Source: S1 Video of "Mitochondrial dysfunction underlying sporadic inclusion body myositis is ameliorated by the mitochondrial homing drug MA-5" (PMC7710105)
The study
The authors culture myoblasts from muscle biopsies and skin fibroblasts from patients with sIBM, a muscle disease of older adults, and examine their mitochondria with and without MA-5, a mitochondria-homing indole compound.

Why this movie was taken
It is the live imaging of mitochondria in human sIBM myoblasts given 0.1% DMSO (vehicle) or 10 µM MA-5 for 24 h. Green is MitoTracker Green, which labels mitochondria; fluorescence microscope (Keyence BZ-X700). Two fields are side by side. The window title reads BSO+DMSO (marked reference), then BSO+MA-5 (marked comparison), so left is probably DMSO and right MA-5. The caption instead says upper and lower and does not mention BSO, a glutathione synthesis inhibitor used for oxidative stress; whether BSO was present is unsure. The clock runs from 0 to 4 min 55 s in 60 frames, about 5 s apart. The scale bars carry no printed length (10 µm in the related figure; unsure here).

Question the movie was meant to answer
How do mitochondria move in patient myoblasts over about 5 min, and does this differ between vehicle and MA-5?

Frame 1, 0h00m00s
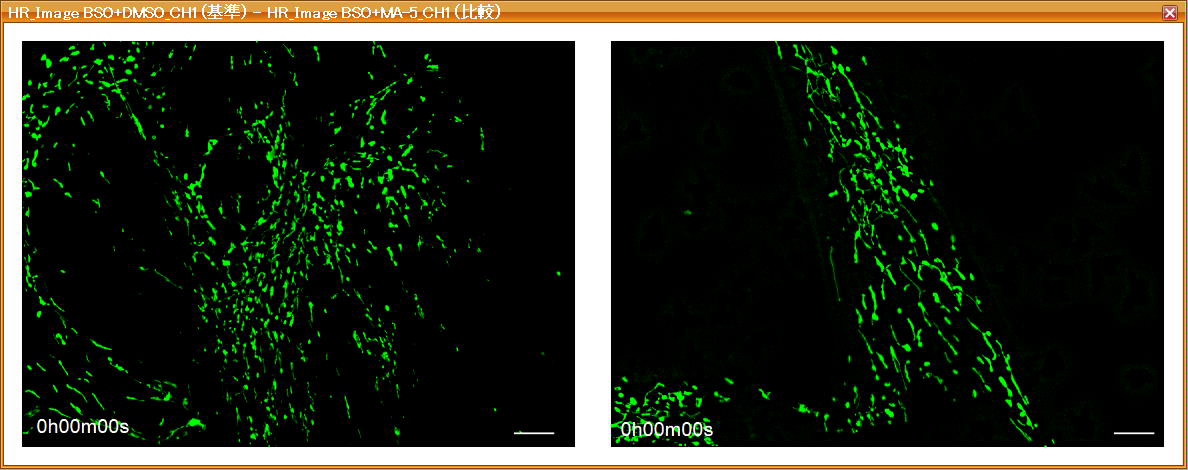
Myoblasts, the mononucleated precursors of muscle fibres, depend on mitochondria that are constantly remodelled: mitofusins and OPA1 fuse them, DRP1 divides them, and kinesin and dynein carry them along microtubules while actin and other tethers hold many in place. In other cells, fusion lets mitochondria share contents, and fission frees pieces for transport or mitophagy; oxidative stress often tips the balance toward fragments. The movie asks whether 24 h of MA-5 changes how mitochondria move in sIBM myoblasts. MitoTracker Green reports mitochondrial mass and shape, and only weakly membrane potential, so brightness alone cannot tell us how well they respire.

In the probable DMSO field, mitochondria are mostly separate short rods and dots, with a few longer threads, packed around an oval mitochondria-free space that is probably a nucleus. Many lie parallel to the cells' long axes, as expected if microtubules organise them. In the probable MA-5 field, an elongated cell also holds discrete, axially aligned mitochondria, including some long thin threads, while a neighbour carries shorter ones. Both populations thus start largely unconnected. The fields differ in cell shape and crowding, so this single frame cannot assign differences to MA-5, and it says nothing yet about movement.

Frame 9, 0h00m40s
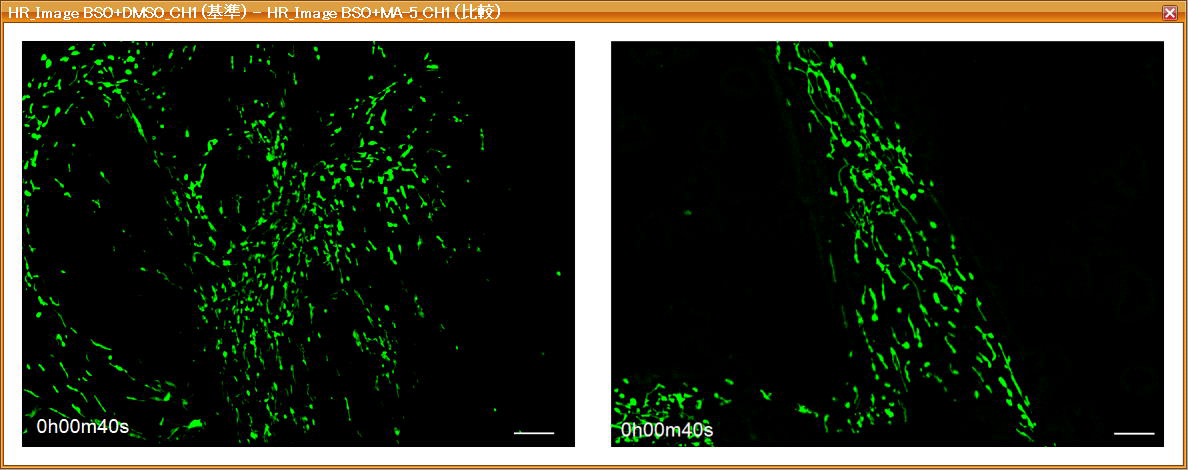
A mitochondrion divides in the probable MA-5 cell. A thin thread about 15 µm long (if the bars are 10 µm) lies along the cell's edge and slides and stretches slightly over the first 30 s. At 35 s it breaks near its middle into two pieces of about 7 and 6 µm. Both new ends are sharp, and the gap between them widens from about 3 to 6 µm by 40 s, so a stretched tubule has probably recoiled after division; a dip out of focus would not move both ends apart. DRP1 is the likely divider, but nothing here reports it.

Along the same edge, nearer the upper end, a short mitochondrion makes a real run: it covers about 11 µm in 40 s, near 0.28 µm/s, away from mid-cell. That speed and straight path fit a motor on a microtubule, though whether kinesin or dynein depends on microtubule polarity. Most of its neighbours only bend: kinked tubules at the upper end are drawn into more parallel threads.

In the probable DMSO field, most rods and dots around the presumed nucleus keep their places, so tethering dominates. A thin arched thread below the nucleus loses part of its span, by division or by leaving focus. The fields differ in crowding, so a drug effect remains unproven.

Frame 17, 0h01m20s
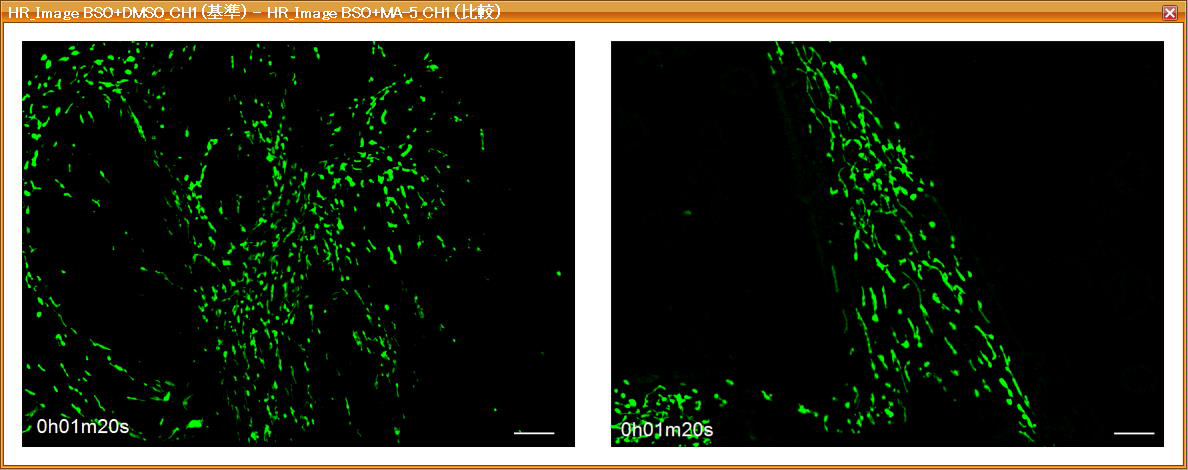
The two daughters of the divided edge mitochondrion stay separate and move independently in the probable MA-5 cell. The upper one slides about 3.5 µm along the edge between about 50 s and 1 min 10 s and then rests; the lower one holds its place and begins to bend by 1 min 20 s. The short mitochondrion travelling along that edge goes another 10 µm or so and reaches the cluster at the upper end, slowing as it arrives. Transport here is therefore sustained over tens of seconds, but only for a few mitochondria.

The opposite event appears lower in the cell. A short rod and a beaded thread lying end to end close the gap between them at about 1 min and look like one continuous thread from 1 min 5 s. This is probably end-to-end fusion, mediated in other cells by mitofusins and OPA1, but without a marker of shared contents tight contact would look the same.

At the upper end, a tubule curls into a hook around 1 min and straightens by 1 min 20 s, so a curved outline need not precede division. In the probable DMSO field, mitochondria still make mainly small local shifts, and I see no comparable run.

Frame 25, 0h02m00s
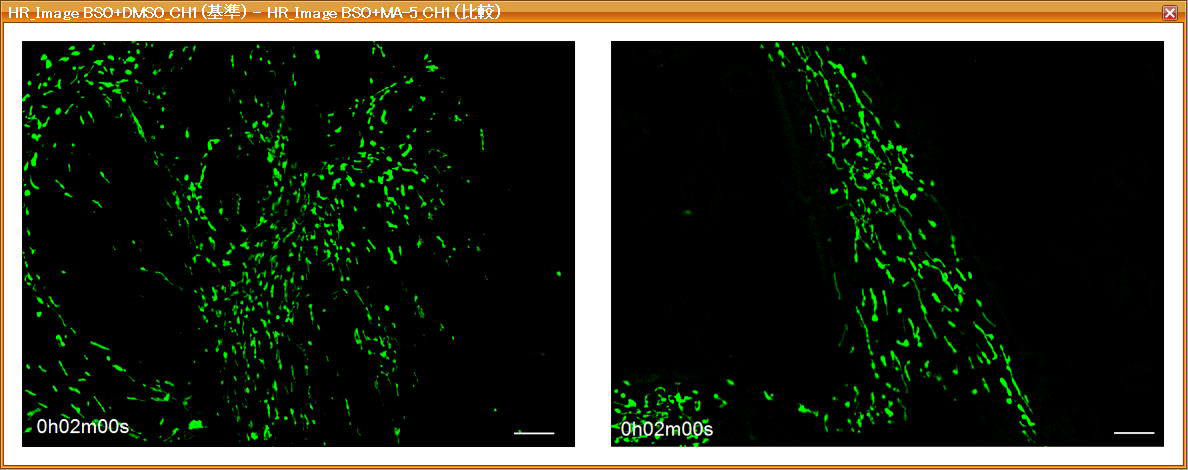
A mitochondrial segment changes partners in the probable MA-5 cell. On one flank of the mid-cell tangle, a hooked tubule forms the upper part of a rod until about 1 min 25 s. By 1 min 30 s it has parted from the rod below, and by 1 min 35 s it is continuous with a short mitochondrion above, making the kinked thread that persists to 2 min. Division followed by fusion within about 5 s is the likely reading; in HeLa cells and fibroblasts such paired events outnumber repeated divisions or repeated fusions (PMC3359327). Overlap of closely lying tubules could mimic the join, less easily the gap.

The thread that joined end to end lower in the cell stays continuous, and its beads even out by 1 min 40 s, which strengthens fusion over chance alignment. At the cell's edge, the lower daughter moves about 4 µm farther from its sister and swings to an oblique angle by 1 min 40 s, then stops. Daughters of one division thus come to rest in different orientations.

Neighbouring short rods and dots hardly move, so these are individual mitochondria being pulled. In the probable DMSO field, rods and dots still mostly jiggle, with no comparable exchange that I can resolve in the crowded regions.

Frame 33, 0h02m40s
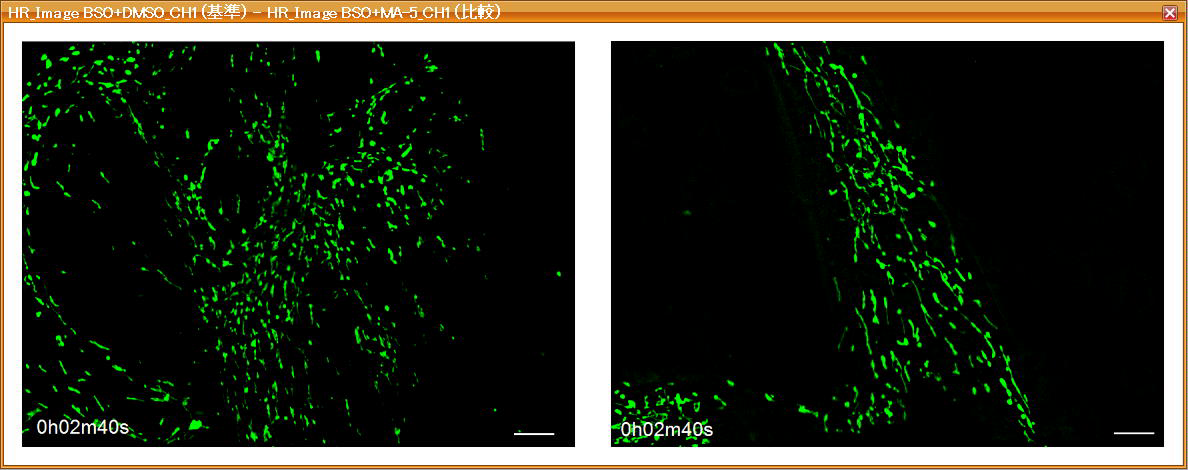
The segment that changed partners is released again in the probable MA-5 cell. On the flank of the mid-cell tangle, the kinked thread thins to a narrow neck by 2 min 15 s and parts at about 2 min 20 s. The freed piece curls into a small ring, about 2 µm across, by 2 min 25 s and keeps that outline to 2 min 40 s. It was joined to the upper mitochondrion for only about 45 s, which resembles the brief fusion-then-division cycles called kiss-and-run in other cells (PMC3359327). Loss of its straight shape on release suggests that tension had been holding it out. Its ends may only touch or overlap, and a single ring is no evidence of damage.

At the lower side of the tangle, thin tubules regroup into a longer strand, and toward the cell's upper end another tubule opens into a wider loop. The two daughters at the cell edge now stay nearly still, so anchoring resumes after movement.

In the probable DMSO field, the population of short mitochondria still shows only small local shifts, with no clear long-range transport.

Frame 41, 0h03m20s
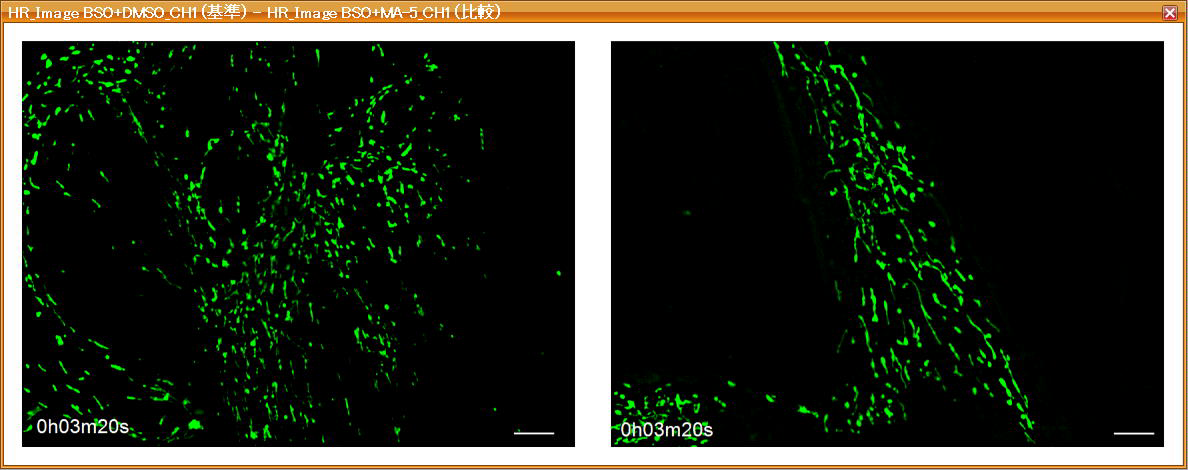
The ring opens again in the probable MA-5 cell, so it was a curled mitochondrion and not a permanently closed one. At about 2 min 50 s it unrolls into a straight rod that lies across the cell axis, reaches about 5 µm toward the cell's edge by 3 min 5 s, and bends at its outer end by 3 min 20 s. A motor pulling one end along a crosswise track, or simple elastic straightening, could do this. Near the upper end, long threads become beaded and interrupted over the same period. The field as a whole stays equally sharp, so general focus drift is unlikely, but division, thinning below detection and local tilting all remain possible.

In the probable DMSO field, a short rod lying within the nuclear outline constricts at mid-length from about 3 min and looks like two separate dots at 3 min 15 s to 3 min 20 s. This is pearling or early division; the neck may only be too thin to see. In the thick strand beside the nucleus, several mitochondria dim and blur, probably as they leave the plane of focus, while an oblique tubule below the nucleus that has been there since the first minute holds its place. Local remodelling therefore occurs in both fields.

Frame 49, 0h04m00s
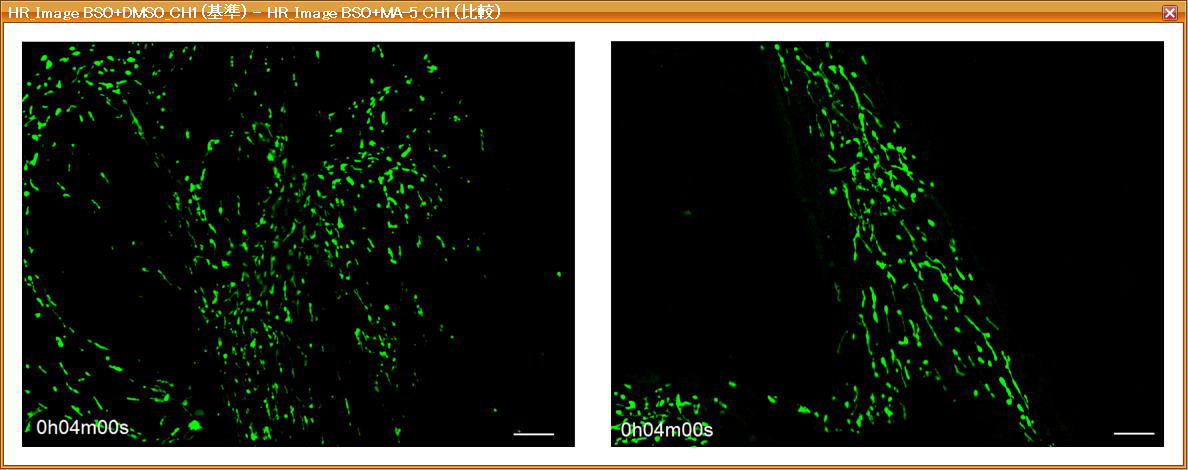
At the upper end of the probable MA-5 cell, a thick mitochondrial bundle beside the cell's edge frays into two or three thin strands between about 3 min 25 s and 4 min. From about 3 min 35 s to 3 min 55 s, a fine branch also stretches from it toward neighbouring threads, and at 4 min one strand begins to lengthen along the edge. Motors pulling different strands along different microtubules would probably separate them like this; unbundling of separate mitochondria that lay side by side would look similar. Nearby, one interrupted thread again looks continuous, which weakens division as the explanation for that gap, although refusion cannot be excluded. The crosswise rod on the flank of the tangle straightens and then bows, while lower rods mostly stay put.

In the probable DMSO field, the constricted rod within the nuclear outline shows a thin neck between its two swellings again from about 3 min 25 s, so the pinching seen just before was probably pearling without completed division. The rods lining the nucleus and the oblique tubule below it stay in place. Mitochondria in the thick strand go on dimming more than those in the flatter neighbouring cells, which points to depth changes there in addition to bleaching.

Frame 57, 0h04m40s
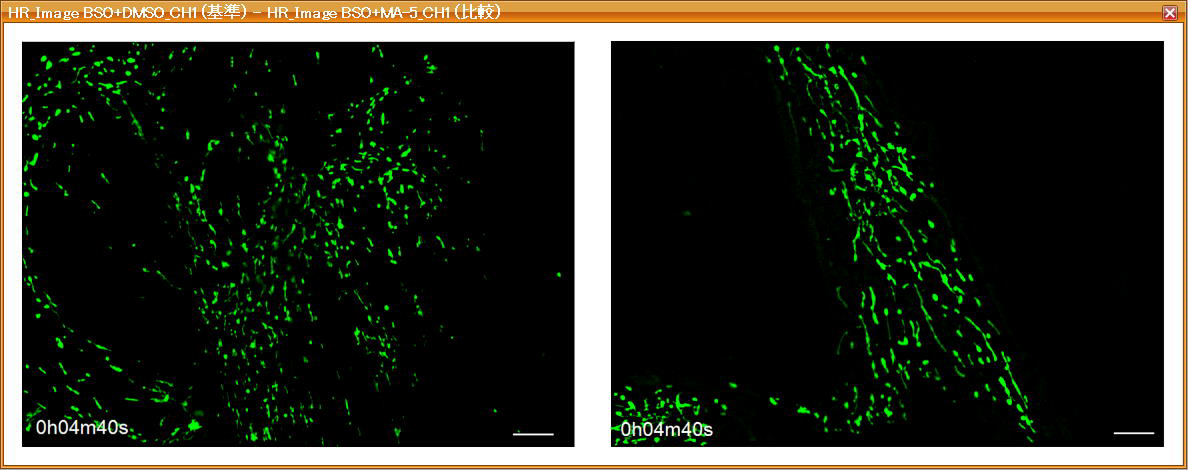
A thin tubule is pulled out of a mitochondrion and then breaks away in the probable MA-5 cell. From the frayed bundle at the upper end, one strand extends along the cell's edge from 4 min, its tip advancing about 8 µm in 25 s, near 0.3 µm/s. At 4 min 25 s it separates from the bundle, and the freed mitochondrion, about 11 µm long, slides on toward mid-cell, a further 2 µm by 4 min 40 s. In other cells, kinesin-1 (KIF5B) draws out such tubules (PMC7478960), and pulling force itself can trigger division of a thin tail, needing DRP1 and MFF (PMC10998583). This one behaves as if drawn by a motor, but neither force nor proteins are reported here. It lies far from the thread that divided at 35 s, whose two daughters remain in place lower on the same edge.

The crosswise rod on the flank of the tangle curves at its outer end, and most short rods hold still.

In the probable DMSO field, the rods lining the presumed nucleus and the chains beside it keep nearly the same order, and none makes a clear long run. The field dims further, most in the thick central strand.

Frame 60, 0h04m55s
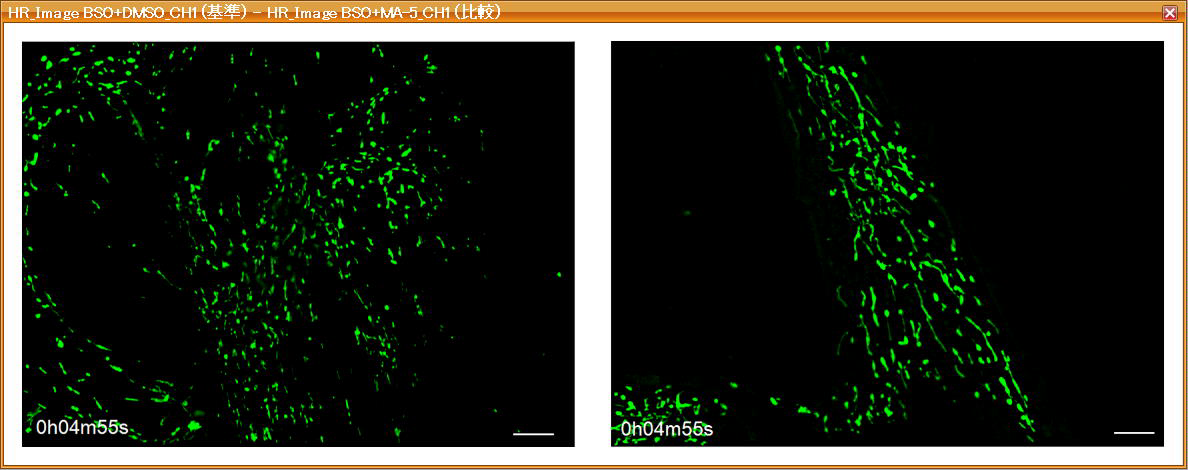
The mitochondrion freed at 4 min 25 s keeps travelling in the probable MA-5 cell. It slides about 2 µm farther along the edge in these last 15 s, near 0.15 µm/s, half the speed at which the tubule was drawn out, and bends at its leading part. Movement that continues after separation suggests that a motor still pulls it, since recoil alone would probably have died away. On the flank of the mid-cell tangle, the crosswise rod curls back until its tip meets the short mitochondrion from which it parted at 2 min 20 s; this could be the start of a second fusion, or only contact. Elsewhere in this cell, long threads keep their axial alignment.

In the probable DMSO field, mitochondria are essentially stationary. Short rods and dots below the presumed nucleus keep their order, and a slender, thin-tailed mitochondrion reaching into the sparsely filled area beside them keeps its shape, so a thin, extended tubule can also be stable.

Both populations end as largely separate mitochondria, most of them tethered. The clear runs and divisions were in the probable MA-5 cell; whether the drug causes that needs tracking across many cells, including the same cells before treatment.

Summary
Patient myoblasts keep most mitochondria tethered while a few are pulled, divided and joined within seconds. In the probable MA-5 cell, a thread along the edge, about 15 µm long if the bars are 10 µm, divides near its middle at 35 s and its daughters move apart. A short mitochondrion runs about 20 µm along the same edge in the first 90 s, near 0.25 µm/s. Two mitochondria join end to end at about 1 min 5 s and stay continuous. On the flank of the mid-cell tangle, a segment leaves one mitochondrion, joins another at 1 min 35 s, parts at 2 min 20 s, curls into a ring and unrolls at 2 min 50 s. From 4 min, a thin tubule is drawn out along the edge, breaks away at 4 min 25 s and slides on to the end. Motors, DRP1 and mitofusins are the likely agents, but none is reported, and fusion is not proven without a marker of shared contents.

In the probable DMSO field, short rods and dots keep their order throughout, apart from slow shifts of up to about 5 µm and a rod that pearls near 3 min 15 s without clearly dividing. The field dims by about 30%, most in the thick central strand (about 40%), where mitochondria also blur, and less (about 20 to 25%) in flatter cells. Bleaching plus local depth change explains much of this, so the shorter, more punctate look at the end is not good evidence of division.

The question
The movie answers the question partly. Most mitochondria in both fields only shift and flex. Among mitochondria separate enough to follow, the median displacement in 30 s was about 0.14 µm with probable DMSO and 0.20 µm with probable MA-5, and shifts above 2 µm made up about 0.3% and 1%. The clear runs and divisions were all in the probable MA-5 field (0 to 1 min 30 s, 2 min 20 s, 4 min to 4 min 55 s). However, that cell is less crowded and already had longer threads, so its events are easier to see. One field each, uncertain BSO exposure and no pretreatment images mean the movie cannot show that MA-5 caused the difference.

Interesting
1. Both divisions along the probable MA-5 cell's edge followed extension or sliding of a thin tubule, and the pieces then moved apart. Pulling might trigger the division, as shown for tail-autotomy fission (PMC10998583). Moderate confidence in the division, low in the cause. Test by depleting KIF5B or DRP1, with DRP1 and microtubules imaged together.

2. One segment changed partners, stayed joined for about 45 s and was released, and its tip touches the same partner again at 4 min 55 s. This may be kiss-and-run exchange, perhaps a way for patient mitochondria to share contents while staying separate. Moderate confidence in the outlines, low in fusion. Photoactivatable GFP in the matrix would show mixing, and mitofusin knockdown whether fusion is needed.

3. In the probable MA-5 field, the neighbouring cell keeps short mitochondria while the elongated cell keeps threads. Cell shape or differentiation state might set mitochondrial form more than the drug. Moderate confidence in the contrast, low in its cause. Desmin and myogenin staining after imaging, plus micropatterned cells of fixed shape with and without MA-5, would test this.

